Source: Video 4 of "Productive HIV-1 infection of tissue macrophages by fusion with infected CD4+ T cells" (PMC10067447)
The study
The authors co-culture HIV-1-infected CD4+ T cells with human macrophages and ask by which routes the virus passes from one to the other, how well each route works, and what in the macrophage controls it.

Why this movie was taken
It is part of the description of contacts between infected T cells and macrophages. Jurkat T cells were infected with a GFP-expressing virus (ADA-GFP-VSVG), sorted by flow cytometry, and added to macrophages derived from human blood monocytes 30 min before filming. Green is HIV-GFP; grey is transmitted light (DIC), with no separate macrophage dye. Left panel: GFP alone; right panel: GFP over DIC. Live spinning-disk confocal, 60x objective. Cells are not labelled in the frames. Scale bar 10 µm. The clock runs from 00:00 to 02:00, apparently hours:minutes; the caption says one image every 7 min, which does not fit easily with about 41 distinct frames over that time.

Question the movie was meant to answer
What happens to the two cell types and to the GFP signal when infected T cells meet macrophages, and over what time?

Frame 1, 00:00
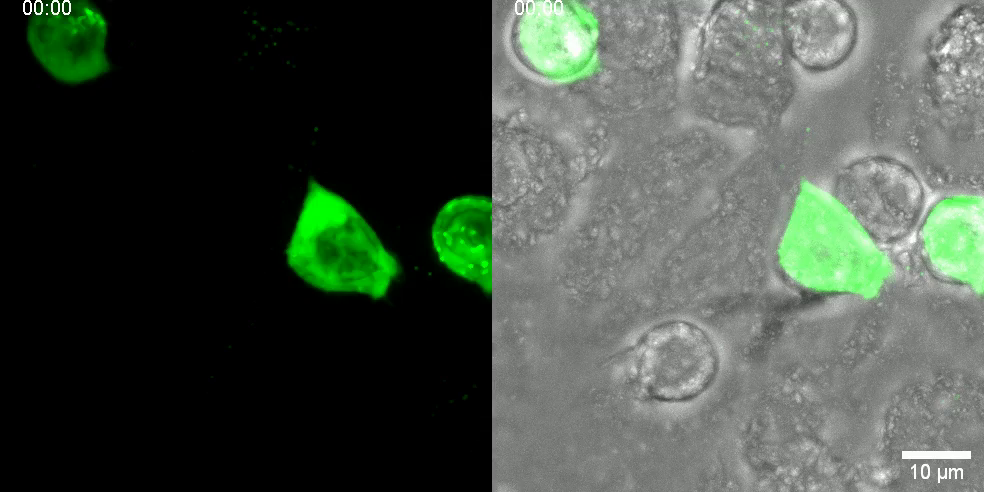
HIV-1-infected T cells, a possible source of virus, have settled among human macrophages. Macrophages carry CD4 and CCR5, so the viral envelope protein on infected cells can engage them. In other work, virus has reached macrophages as free particles, across tight contacts, by engulfment of whole infected cells or by cell-cell fusion. These routes should look different here: fusion should spread soluble GFP quickly through a macrophage, engulfment should keep it inside a bounded body, and particle uptake should leave small puncta.

At the start, strong GFP is confined to three cells. Two are rounded, T-cell-like and carry bright puncta, which may be viral protein assemblies if the GFP is tied to Gag. The third is angular and drawn out to a point, with a bright cytoplasmic pole and a dimmer region that is probably the nucleus. It is probably an infected T cell polarised or spread on a macrophage, but without a macrophage dye its identity is uncertain. Broad, flat, granular cells, probably the macrophages, lack diffuse GFP. Faint puncta over one of them could be captured virus or lysosomal autofluorescence. Round GFP-negative cells are probably T cells without detectable expression. Cells already touch, but no bulk transfer of GFP into a clearly identifiable macrophage is evident.

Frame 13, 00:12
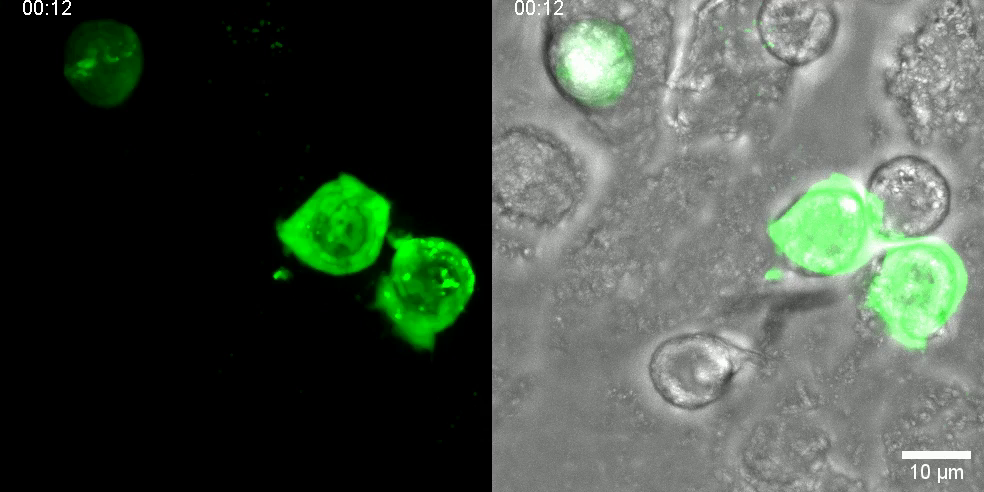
The infected T cells are actively crawling and probing over the macrophages, but they have not emptied GFP into them. The angular infected cell keeps remodelling: it draws out a tail, rounds up by 00:06, then sends out new points in other directions. Such fast shape change, probably driven by actomyosin, strengthens its identification as a T cell. Between 00:09 and 00:12 the punctate infected cell moves about 7 µm, spreads a ragged protrusion and comes up against it. A GFP-negative round cell also extends and retracts processes, so this motility does not depend on detectable viral expression.

A GFP-positive body about 2 µm across appears by 00:03, apart from the infected cells, and from 00:06 stays near the angular one. It could be a shed T-cell fragment or a virus cluster; its origin is not visible. The dimmer infected cell now overlies a macrophage, probably partly out of focus. No macrophage has gained diffuse GFP, so there is no sign of fusion.

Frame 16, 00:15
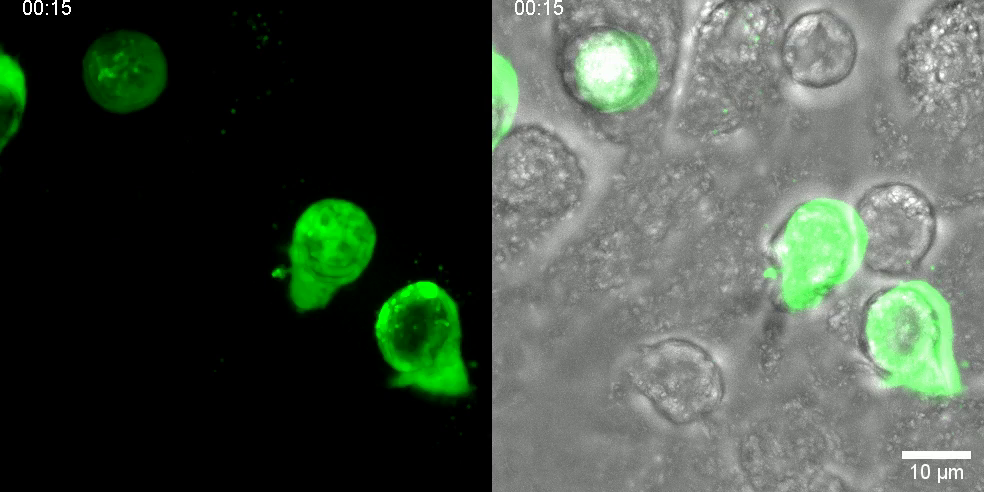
The two infected T cells have let go of each other within about 3 minutes, so their contact was brief probing, not a stable synapse or fusion. The punctate cell moves a few micrometres away and polarises: it spreads a broad, puncta-poor protrusion on its far side, probably the leading edge, while its bright puncta now line the opposite margin and include a cap about 2 µm wide. In other work, Gag gathers at the uropod, the rear of a polarised T cell, and engages target cells there. That may be happening here, though a change in focal depth could also alter which puncta are seen. A few faint dots beyond this pole could be shed particles.

The angular cell withdraws its corners into a round body with one blunt lobe, and the small GFP-positive body now seems joined to it by a thin strand, which favours a tethered T-cell fragment. A fourth infected cell enters the field. The adjoining round cell and the macrophages still lack diffuse GFP.

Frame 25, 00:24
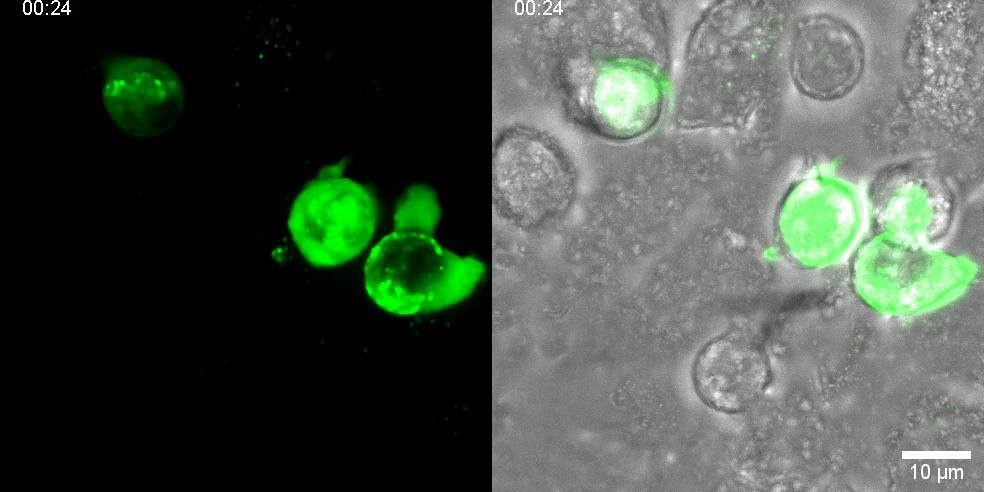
The punctate infected cell swings round and, within about 3 minutes, engages the round GFP-negative cell beside it. It stays almost in place until 00:21, with puncta lining one pole and a puncta-poor taper at the other, then by 00:24 its body has moved about 9 µm, away from the taper. This corrects my earlier leading-edge reading: either the taper was the trailing end or the cell reversed polarity.

A puncta-free lobe about 6 µm wide now joins it by a neck and overlaps the round cell. The GFP is bounded and does not fill that cell, so a protrusion over or under it is likelier than fusion; later frames should show whether it retracts or spreads. Puncta line the infected cell's margin, including the contact, but cluster most on the opposite side, so no virus-rich synapse is evident.

The angular cell rounds, then extends a small process. The nearby GFP-positive body now looks like a puncta cluster, weakening the single-fragment reading. Flat macrophages still lack diffuse GFP.

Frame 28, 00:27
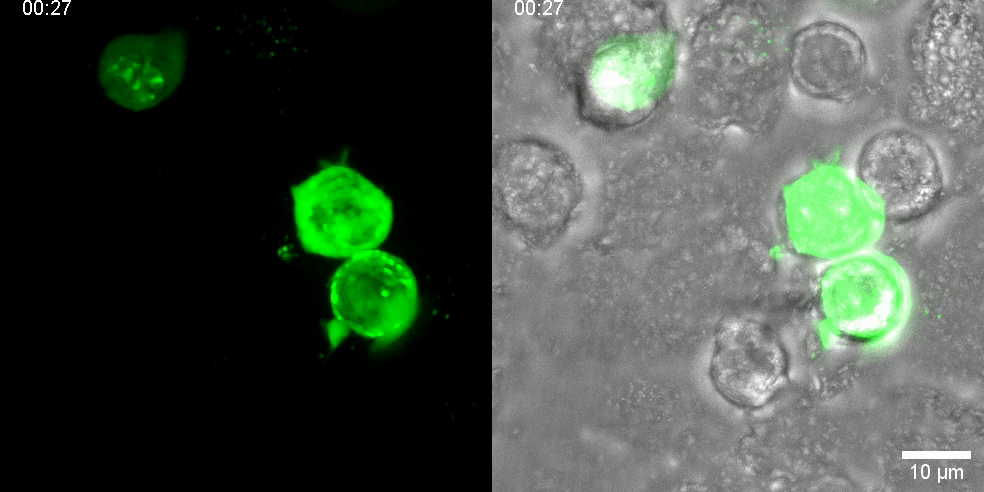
The punctate infected cell breaks off its engagement with the GFP-negative round cell within about 3 minutes, leaving no detectable GFP in it. This settles the previous question: the lobe was a protrusion over or under that cell, and fusion is very unlikely, because soluble GFP would have stayed and spread. The infected cell also pulls in its taper, rounds up and shifts about 6 µm, now pressing against the angular infected cell, while a small new wedge forms on its far side. Such quick retraction is probably driven by cortical actomyosin.

Puncta now line much of its margin without concentrating at the new contact, so a virus-rich synapse is still not evident. A few faint dots lie near where the taper had been; they may be particles left behind, or ones its brightness had hidden.

The angular cell becomes cornered again and abuts the round cell, and the dimmer infected cell extends a taper over its macrophage. No flat macrophage has gained diffuse GFP.

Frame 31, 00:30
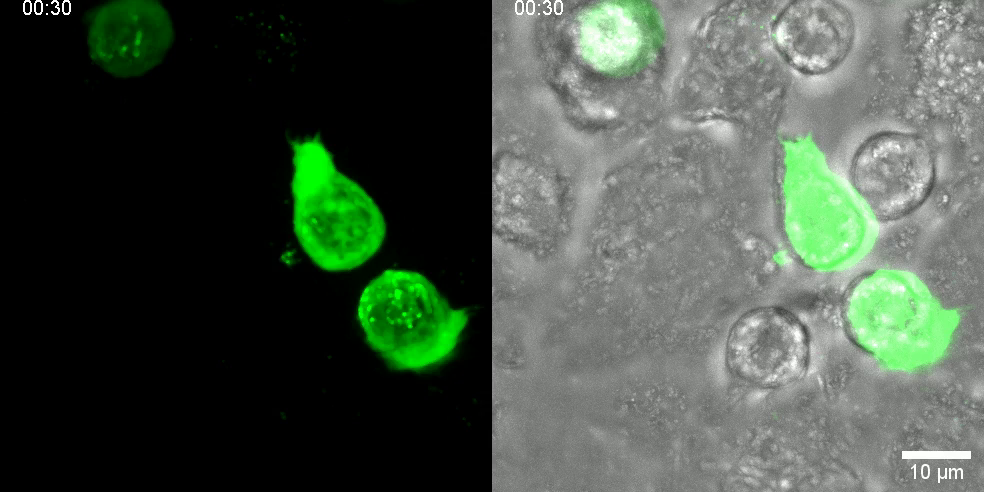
The two infected T cells part again within about 3 minutes, so this second contact is also brief, with no stable synapse and no fusion. Each extends on the side away from the other. The punctate cell shifts about 4 to 5 µm and has lost its small wedge; it now spreads a broad, puncta-poor crescent on the side it moved toward, probably a new actin-driven leading edge. The angular cell pushes out a thick, GFP-filled lobe tipped with fine spikes, leaving its likely nucleus in the rounded body.

Puncta now dot the middle of the punctate cell as well as its margin. They may be assemblies at the upper or lower membrane brought into focus, or in internal compartments. The GFP-positive cluster stays almost in place as the angular cell remodels beside it, so it is probably held on the substrate or a macrophage.

The dimmer infected cell retracts its taper and moves about 5 µm across its macrophage, which stays without diffuse GFP, so it is still crawling over it rather than fusing.

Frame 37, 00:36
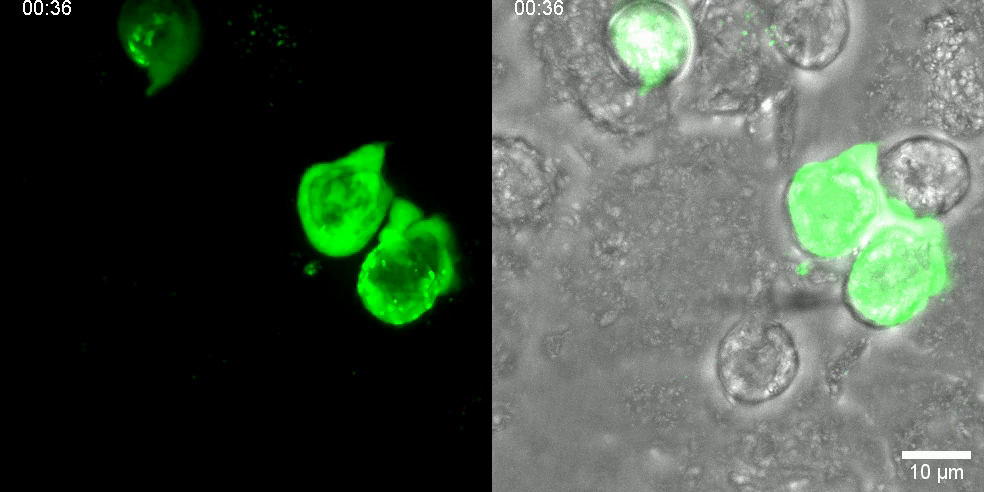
The infected T cells re-engage and then both turn toward a GFP-negative round cell, still probing without visible cytoplasmic transfer. By 00:33 the angular cell stretches into a spindle whose blunt foot touches the punctate cell. By 00:36 it withdraws both ends and points a new process at the round cell.

The punctate cell swaps its crescent for a lobe on another side by 00:33, then shifts about 6 µm and protrudes between the angular and round cells. So the 00:30 crescent was a transient protrusion, not a lasting leading edge. Many puncta end up along the margin away from these new lobes, consistent with a rear enrichment but not with a virus-rich front contact. Boundaries remain distinct.

The dimmer infected cell slides largely off its macrophage at 00:33, exposing a body without diffuse GFP, which argues against fusion there. By 00:36 it is back with a short tail and puncta grouped nearby, possibly a uropod. Puncta on the neighbouring macrophage persist, their origin unresolved.

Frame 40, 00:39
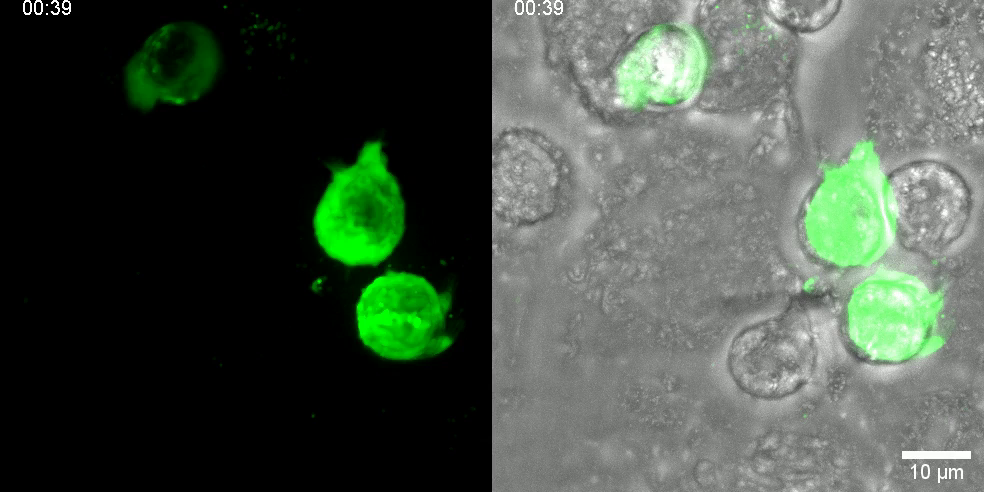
The infected T cells disengage again within about 3 minutes, leaving no detectable GFP fill in the round cell they had been probing. The punctate cell withdraws the lobes it had pushed between its neighbours, rounds up and backs off about 6 µm, opening a narrow gap from the angular cell and keeping only small fins on one flank. Cortical contraction probably drives this, as in its earlier retractions. Its puncta now form a band across the body instead of lining the rear margin, so the rear enrichment was either transient or depended on focal depth. A few faint dots lie where its lobes had been, possibly shed particles.

The angular cell instead presses against the round cell while extending a spiky process past it. A second GFP-negative round cell, below, polarises and sends a process toward the GFP-positive cluster, without visible uptake.

The dimmer cell moves about 5 µm and replaces its tail with a puncta-poor lobe; its puncta are no longer grouped, weakening the uropod reading. The macrophages still lack diffuse GFP.

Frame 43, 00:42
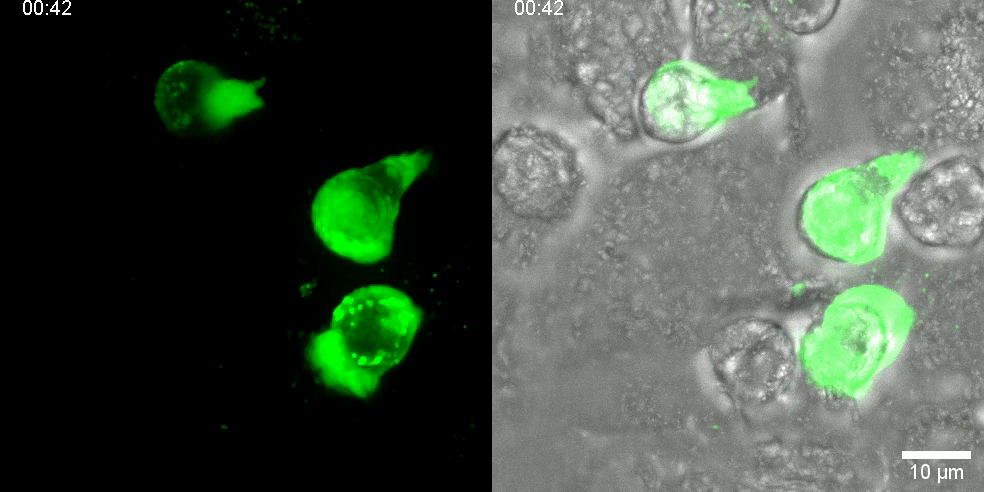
The punctate infected cell now turns to the lower GFP-negative round cell, another short-range probe with no visible GFP transfer. It shifts about 5 µm, loses its fins and spreads a bright, puncta-poor lobe that meets or overlaps that cell's edge; the round cell stays unfilled. Puncta now ring a dim centre, probably the nucleus, partly inside the outer margin. They may be internal or on membrane at another focal height, so the 00:39 band was probably a matter of focus or cell rotation. They are not massed at the new contact. Faint dots near its former flank may be particles left behind.

The angular cell swings its process over the upper round cell while their bodies part. The lower round cell has withdrawn its process, leaving the GFP-positive cluster outside it.

The dimmer cell crawls about 5 µm to its macrophage's edge and extends a forked lobe over the neighbouring macrophage, with puncta mostly on the opposite side. Neither macrophage gains diffuse GFP.

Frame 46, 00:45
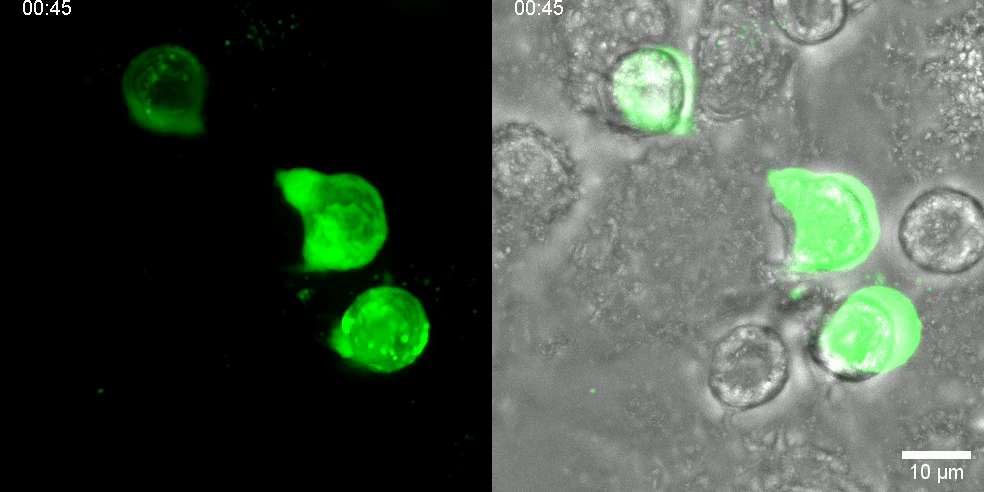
All three infected cells withdraw the protrusions they had made at 00:42, again leaving no detectable GFP in the cells they touched. The punctate cell pulls its bright lobe back to a small stub and rounds up, probably by cortical contraction. A gap now separates it from the lower GFP-negative round cell, which stays unfilled, so fusion is unlikely there. Its dim centre is gone and puncta are scattered across the body and along opposite margins, which fits a change in focal height or cell rotation better than a lasting virus-rich pole.

The angular cell loses the process near the upper round cell and sends two new GFP-filled horns out the other way, one trailing a fine thread near the still-bounded cluster. Faint dots remain between these two cells, possibly shed particles.

The dimmer cell rounds up and moves about 4 µm back over its first macrophage. The neighbouring macrophage it had overlapped keeps its puncta but gains no diffuse GFP; the rim beside the infected cell probably reflects movement between the fluorescence and DIC exposures.

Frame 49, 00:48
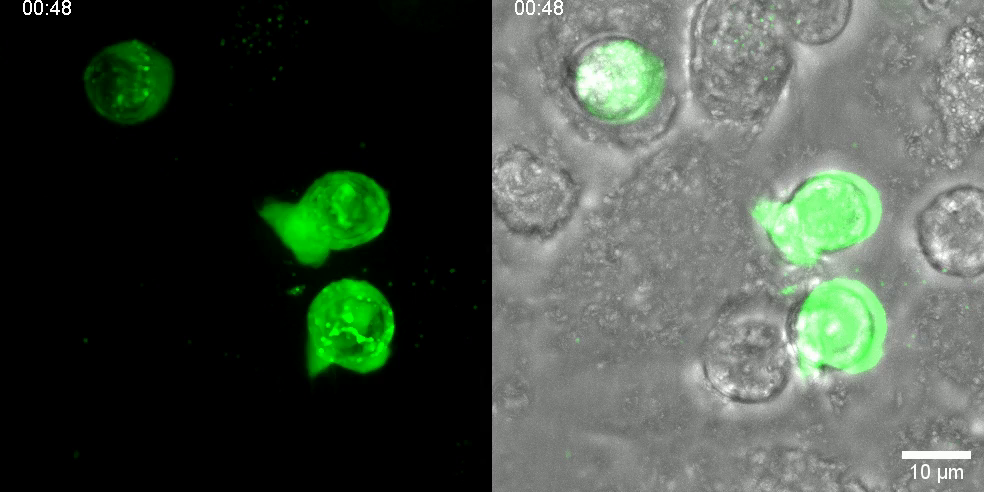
The punctate infected cell returns to the lower GFP-negative round cell. It shifts about 5 µm, replaces its stub with a puncta-poor wedge and touches or overlaps that cell's edge. The neighbour stays unfilled, so this is another probe with no sign of fusion. The brightest signal in the infected cell is now a winding band about 6 µm long, with beads, between dim regions that are probably nucleus. It could be Gag-rich folded surface membrane or an internal compartment, and one focal plane cannot decide. It does not lie at the contact.

The angular cell gathers its two horns into one thick, GFP-filled lobe with a neck, leaving a round body behind, probably by actin-driven protrusion and cortical contraction. The GFP-positive cluster barely moves, supporting attachment below.

The dimmer cell rounds up, moves about 5 µm and sits within its macrophage's outline, with puncta in a row. That resembles engulfment, but its earlier crawling favours lying on top; continued immobility would strengthen the case for uptake. The neighbouring macrophage keeps only puncta, and neither gains diffuse GFP.

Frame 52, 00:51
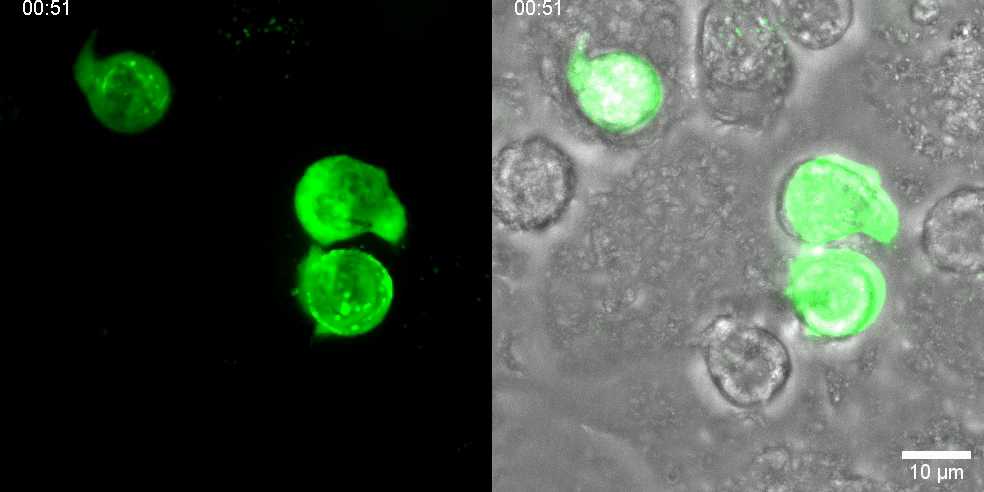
The punctate infected cell drops its contact with the lower GFP-negative round cell and returns to the angular one, leaving the round cell unfilled, so this was another brief probe without fusion. It shifts about 5 µm, pulls in most of its wedge and keeps thin, puncta-poor fins on one flank, one reaching the angular cell. Its winding band has given way to separate puncta and a beaded rim around much of the margin. The rim favours Gag at the surface membrane, though the band may simply have left focus. Puncta are not massed at the new contact.

The angular cell withdraws its thick lobe and pushes a new one out on the opposite side, reversing its protrusive axis within about 3 minutes. The GFP-positive cluster stays put as the punctate cell moves against it, further supporting attachment below.

The dimmer cell draws out a curved, puncta-free taper over its macrophage. This active shape change weakens the engulfment reading. Neither macrophage gains diffuse GFP.

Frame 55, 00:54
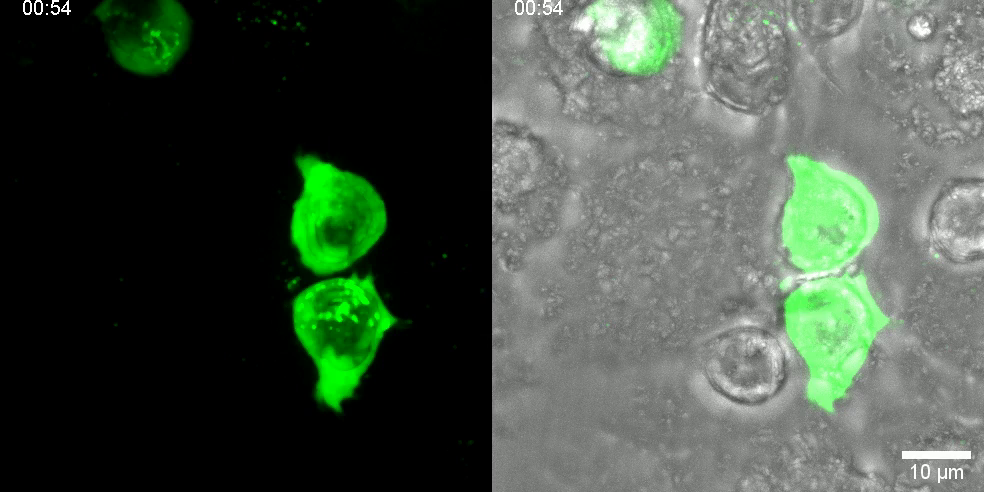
The punctate infected cell parts from the angular one and polarises. Its body shifts about 5 µm and it draws in the flank fins, pushing out a thick, GFP-filled, puncta-poor lobe on its far side, with a finer spike on one flank. The lobe passes alongside the lower GFP-negative round cell, which stays unfilled. Most bright puncta now sit in the half opposite the lobe, again resembling a uropod-like rear enrichment of Gag, although earlier arrangements like this did not last and focal height may contribute. The GFP-positive cluster stays behind, close to its former position, supporting attachment below.

The angular cell again reverses its protrusive axis, losing its lobe and extending a horn on the opposite side.

The dimmer cell retracts its taper and moves about 9 µm, toward the edge of its macrophage, with puncta grouped on one side. Such displacement argues strongly against the engulfment raised at 00:48. The macrophage area it vacates has no diffuse GFP, and the neighbouring macrophage keeps only puncta.

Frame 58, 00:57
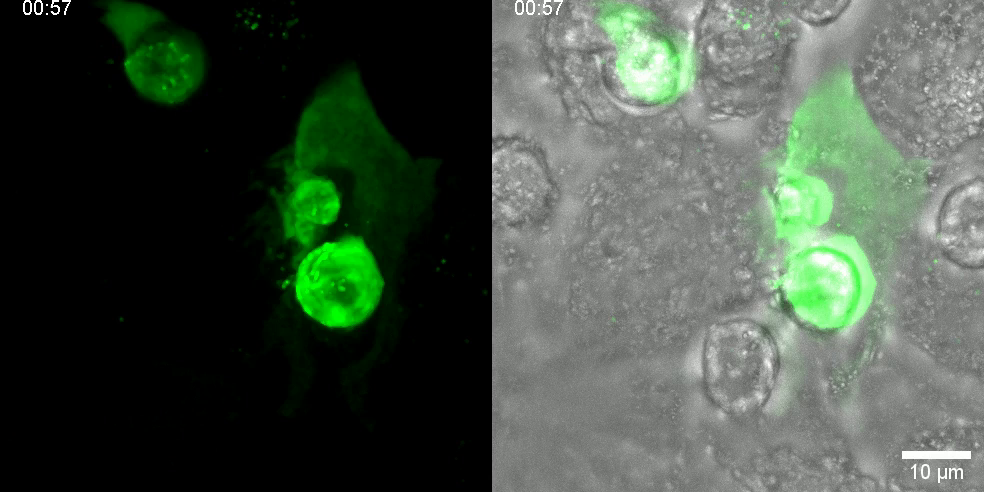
The angular infected T cell has very probably fused with a large, flat cell beneath it, probably a macrophage. Within about 3 minutes its 13 µm GFP-filled body is replaced by a dimmer, diffuse signal outlining a cell roughly 50 µm long, with a pointed upper end and faint extensions running below the punctate cell. GFP summed over the recipient and the remaining body is comparable to what the T cell held at 00:54, so its contents moved rather than escaped. Such rapid mixing fits an open fusion pore better than lysis or a T cell spreading this far.

A bright, round body about 6 µm across remains, with ragged GFP-positive material beside it, and holds about 30% of the visible signal. It is filled with GFP and smaller than the T cell's former round body, so it is more likely cytoplasm still draining than a nucleus.

The recipient is smooth and hard to distinguish in DIC, so my earlier focus on lateral contacts and granular macrophages probably missed the relevant contact underneath. When that contact became fusion-competent is not visible. The large granular macrophage beside it gains no GFP.

The punctate cell retracts its lobe, rounds up and moves about 5 µm over the recipient but keeps its GFP, so it is not the donor. The GFP-positive cluster stays in place. The dimmer cell moves about 5 µm, with a diffuse extension behind it.

